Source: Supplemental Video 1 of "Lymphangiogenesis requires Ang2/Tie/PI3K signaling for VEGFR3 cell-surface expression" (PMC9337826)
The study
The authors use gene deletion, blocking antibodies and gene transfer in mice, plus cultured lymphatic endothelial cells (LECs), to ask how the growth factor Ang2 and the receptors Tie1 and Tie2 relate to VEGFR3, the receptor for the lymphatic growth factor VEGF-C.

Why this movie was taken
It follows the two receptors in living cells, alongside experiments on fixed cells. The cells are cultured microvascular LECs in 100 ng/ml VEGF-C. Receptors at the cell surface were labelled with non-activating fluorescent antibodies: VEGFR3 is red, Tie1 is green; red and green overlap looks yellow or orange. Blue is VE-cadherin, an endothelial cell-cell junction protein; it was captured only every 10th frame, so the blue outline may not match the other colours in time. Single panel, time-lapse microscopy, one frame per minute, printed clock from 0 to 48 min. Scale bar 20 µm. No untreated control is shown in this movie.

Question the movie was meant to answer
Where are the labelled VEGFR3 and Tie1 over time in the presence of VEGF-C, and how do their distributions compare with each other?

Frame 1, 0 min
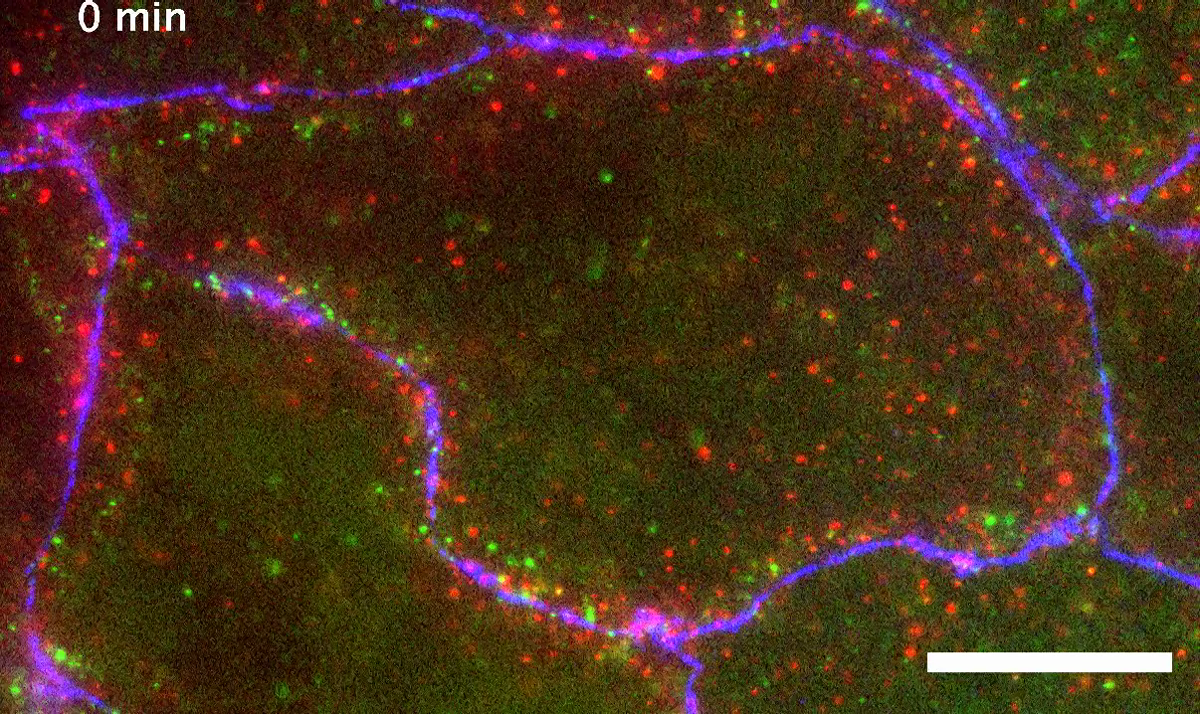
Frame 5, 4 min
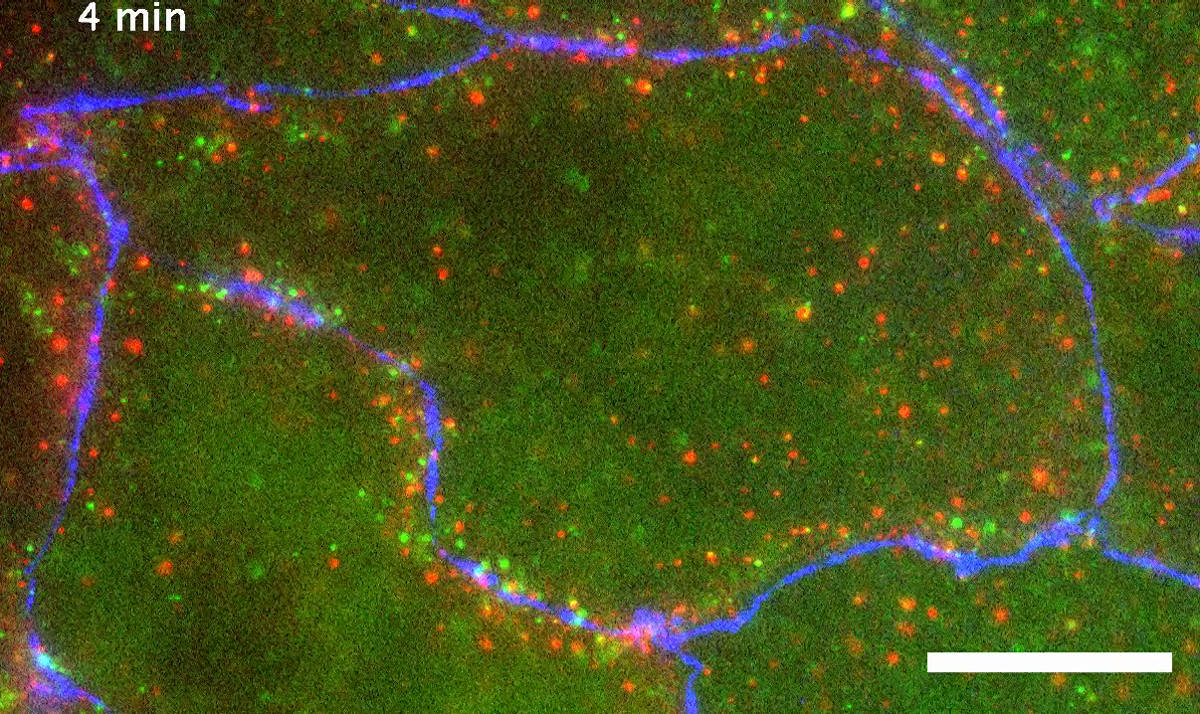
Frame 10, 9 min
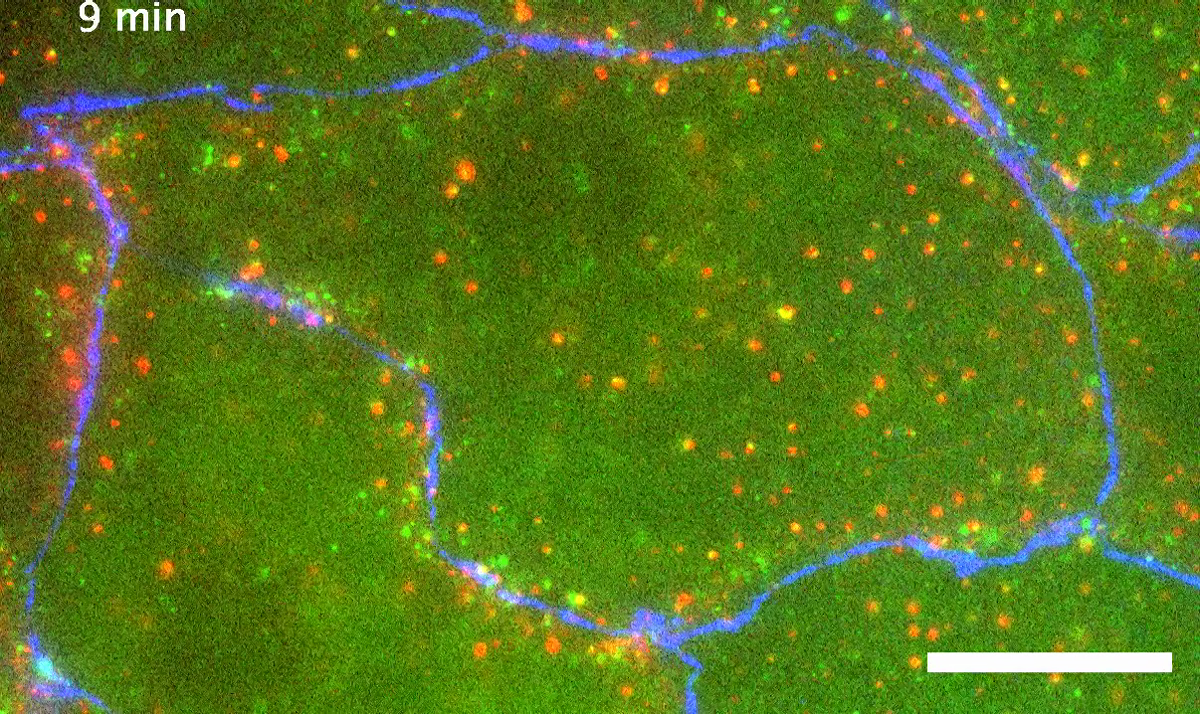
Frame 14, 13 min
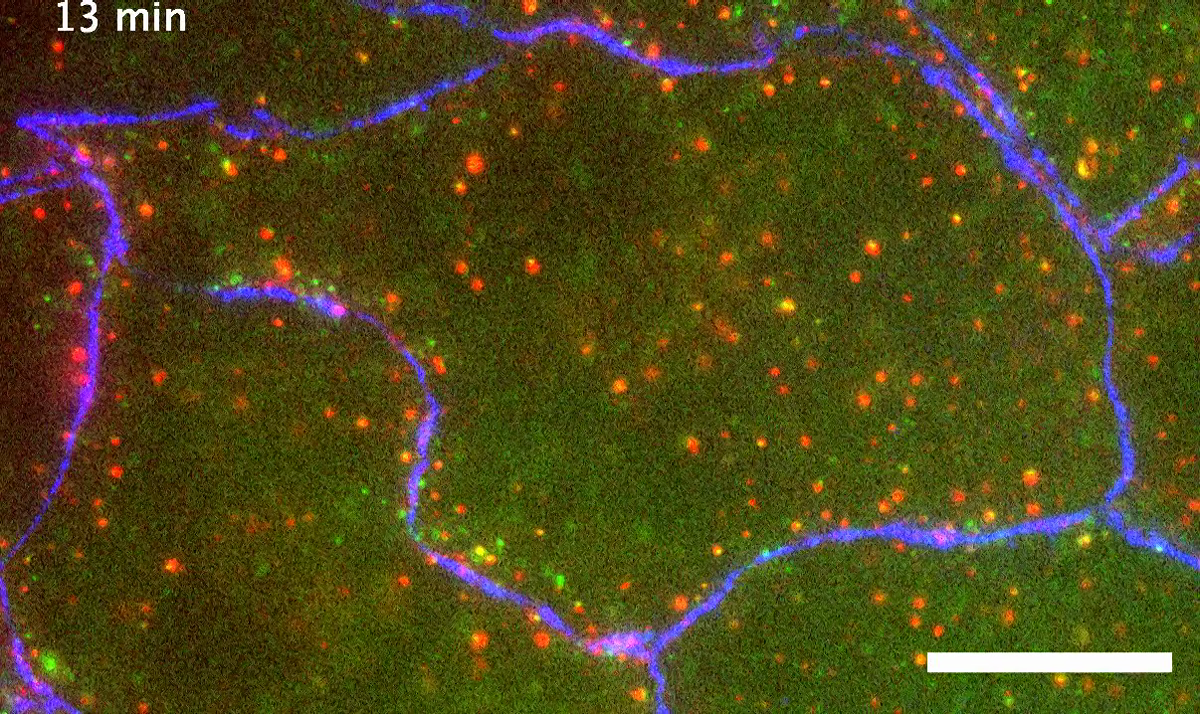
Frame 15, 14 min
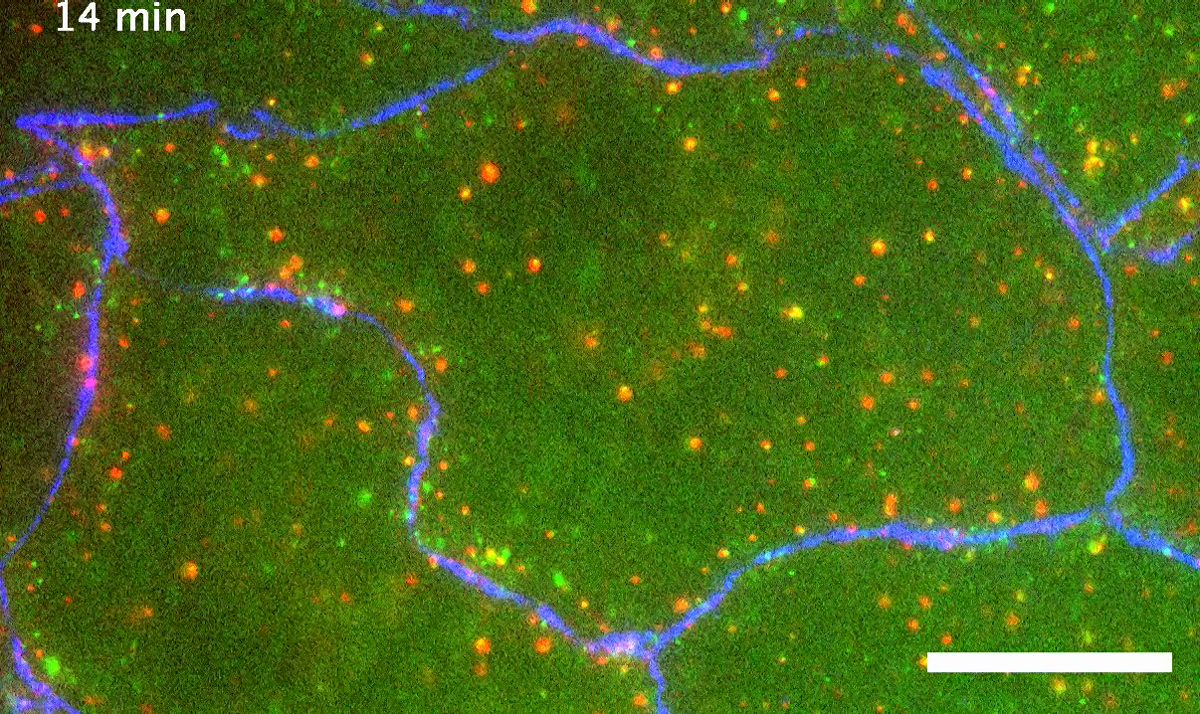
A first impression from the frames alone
VEGFR3 leaves junctions first and Tie1 joins its vesicles much later, as if by a second, slower route. Seen: junctional VEGFR3 falls within the first few minutes, and VEGFR3 puncta are already abundant at 0 min. Tie1 stays mostly separate and beside junctions at first. The share of bright Tie1 puncta coinciding with VEGFR3 then climbs slowly, from about 9% to about 60% by 39 min (values from the notes), and levels off. Established: ligand-bound VEGFR3 is endocytosed. Inference: if the two receptors were taken up mainly as a preformed complex, overlap should be high from the earliest puncta. The lag fits later Tie1 uptake, or separate uptake followed by endosome merging. VEGFR3 endosomes would then be a destination that Tie1 reaches progressively. Slow labelling kinetics of one antibody, or antibody-induced uptake, could also give a lag.

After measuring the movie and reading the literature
Some VEGFR3 vesicles gain Tie1 only later
In one field of lymphatic cells given VEGF-C, vesicles carrying VEGFR3 usually show no detectable Tie1 at first and about four in ten of the early ones that could be followed gain it minutes later, so the overlap builds up with time, but the movie cannot show how Tie1 gets there.

What cannot be shown comes first. There is no untreated movie, no surface quench and no second field, so separate uptake and vesicle fusion are untested. The one fusion test available went the wrong way: a separate Tie1 spot lay close by just before a vesicle gained Tie1 in 40% of 42 events, against 31% at ordinary times.

What is seen: when imaging starts, many VEGFR3 vesicles already sit inside the cells, and most bright Tie1 spots are elsewhere, near junctions. Overlap of the 150 brightest spots of each colour then climbs from 10% to 42% by about 20 min and about 50% at the end, against 1-3% by chance, under every threshold tested. Interior Tie1 spots alone show it too: 2 of 12 at 0 min, 18 of 20 at 18 min. Following single VEGFR3 vesicles, 65 of 205 tracks gained Tie1 and 8 lost it; among those tracked from the first ten frames, 38 of 97 initially Tie1-negative ones gained it. So a substantial minority acquire Tie1 after VEGFR3 is already in the vesicle. But 59 of the 97 never did while followed, and 28 of 50 late-starting tracks were double from first sight. The wide claim, that VEGFR3 endosomes generally collect Tie1, is therefore narrowed.

The claim that VEGFR3 leaves junctions first is not confirmed. Diffuse junctional signal of both receptors falls over the first ten minutes, and both spot populations move inward together. The paper's surface stain still shows some junctional VEGFR3 at 30 min. Clock zero also follows VEGF-C addition and focusing. Frame-by-frame rescaling, clipping and compression limit every intensity statement.

Mechanism is a judgement. The paper's fixed cells favour independent Tie1 entry: Tie1 vesicle number hardly depends on VEGF-C, only about 8 per nucleus are double at 20 min, and Tie1 occurs in early endosomes without VEGF-C and in Tie1-only vesicles in controls at one hour. Its proximity assay favours a preformed pool, as does the slight VEGFR3 rise at gains. I put largely separate uptake with partial meeting at about 50% and joint uptake of a dim pool at about 30%. Bivalent labels could drive some uptake.

The source reports joint accumulation and a partly shared route. What is left as new is the time course and the per-vesicle gain, in one field. Cargo meeting in endosomes is ordinary cell biology.

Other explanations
(a) Joint uptake of a preformed VEGFR3-Tie1 pool, dim at first or entering later, concentrated by endosome merging: about 30%. For: strong VEGFR3-Tie1 proximity signal, ~96 vs ~10 events with controls (Figure 5E, Supplemental Fig 11); 38% of bright VEGFR3 spots already above the Tie1 null at 0 min; 28 of 50 late-starting tracks double at first sight; slight VEGFR3 rise at gains; spot number falls 473 -> 178 by frame 45. Against: bright Tie1-only spots early, Tie1/VEGFR3 ratio rising up to fourfold, 65 vs 8 directional change; equal-ratio merging alone does not change the ratio. Proximity assay used permeabilised cells, so it does not say where the pair forms.
(b) Imaging artefact as the main cause: about 10%. For: rescaling, clipping in frames 25-36, codec colour mixing, red-side overlap peaking in the clipped frames. Against: coincidence of top-ranked spots is insensitive to linear scaling and rises before frame 25; null 1-3%; early red-green contrast uncorrelated and ratio range wide; number of detected green spots does not rise late.
(c) Label-induced uptake: the labels are bivalent mouse monoclonals; cannot be excluded and would still look like separate entry. Slow labelling is unlikely: labelled on ice 30 min and washed before VEGF-C.
(d) Loss of junctional Tie1 spots only: does not explain it all, interior overlap rises, though early interior n is 12-22 spots.
(e) Chance crowding: excluded by shifted nulls.
Remaining ~10%: mixtures or other routes, including Tie1 shedding.

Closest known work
Nearest, opened: PMC9337826 (the source). Same: cells, labels, VEGF-C, joint accumulation, Tie1 vesicle number independent of VEGF-C, low overlap at 20 min, wide overlap at 1 h. New: only the minute-scale rise, the per-vesicle gain count (65 gained, 8 lost, 132 unchanged of 205) and the point that much of the sharing arises after VEGFR3 is already in vesicles. PMC11880633 (review, passages opened): VEGFR3 internalisation regulators, cites the source; nothing on Tie1 arrival in those passages. PMC3250418 (passages opened): VEGF causes Tie1 ectodomain cleavage within minutes, another cause of falling surface Tie1; no VEGFR3 endosomes. PMC5047623, PMC10281526, PMC10129328, PMC11245153: not opened, search results only; Tie1 partners, ligands and mutations. Eight searches found no paper timing Tie1 entry into VEGFR3 vesicles. That separately internalised cargo can meet in sorting endosomes is textbook knowledge, not tested here.

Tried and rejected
Went against or failed to support my reading: green-spot approach before onset not clearly above chance (0.40 vs 0.31); 59 of 97 early negative tracks never gain Tie1, and 28 of 50 late-starting tracks are double at first sight; slight VEGFR3 rise at gains; overlap follows clock time more than track age; VEGFR3-side overlap peaks in clipped frames 25-36 and then falls; final-frame ratio drop; diffuse junctional Tie1 falls no later than VEGFR3.
Rejected as sole explanations: chance overlap, noise spots, bleed-through, relocation from junctions, channel offset (best offset 0,0 in frames 1-24).
Rejected as evidence: absolute and noise-unit intensities (rescaling, codec); step-vs-ramp fits on 13 long tracks (track swaps, noise).

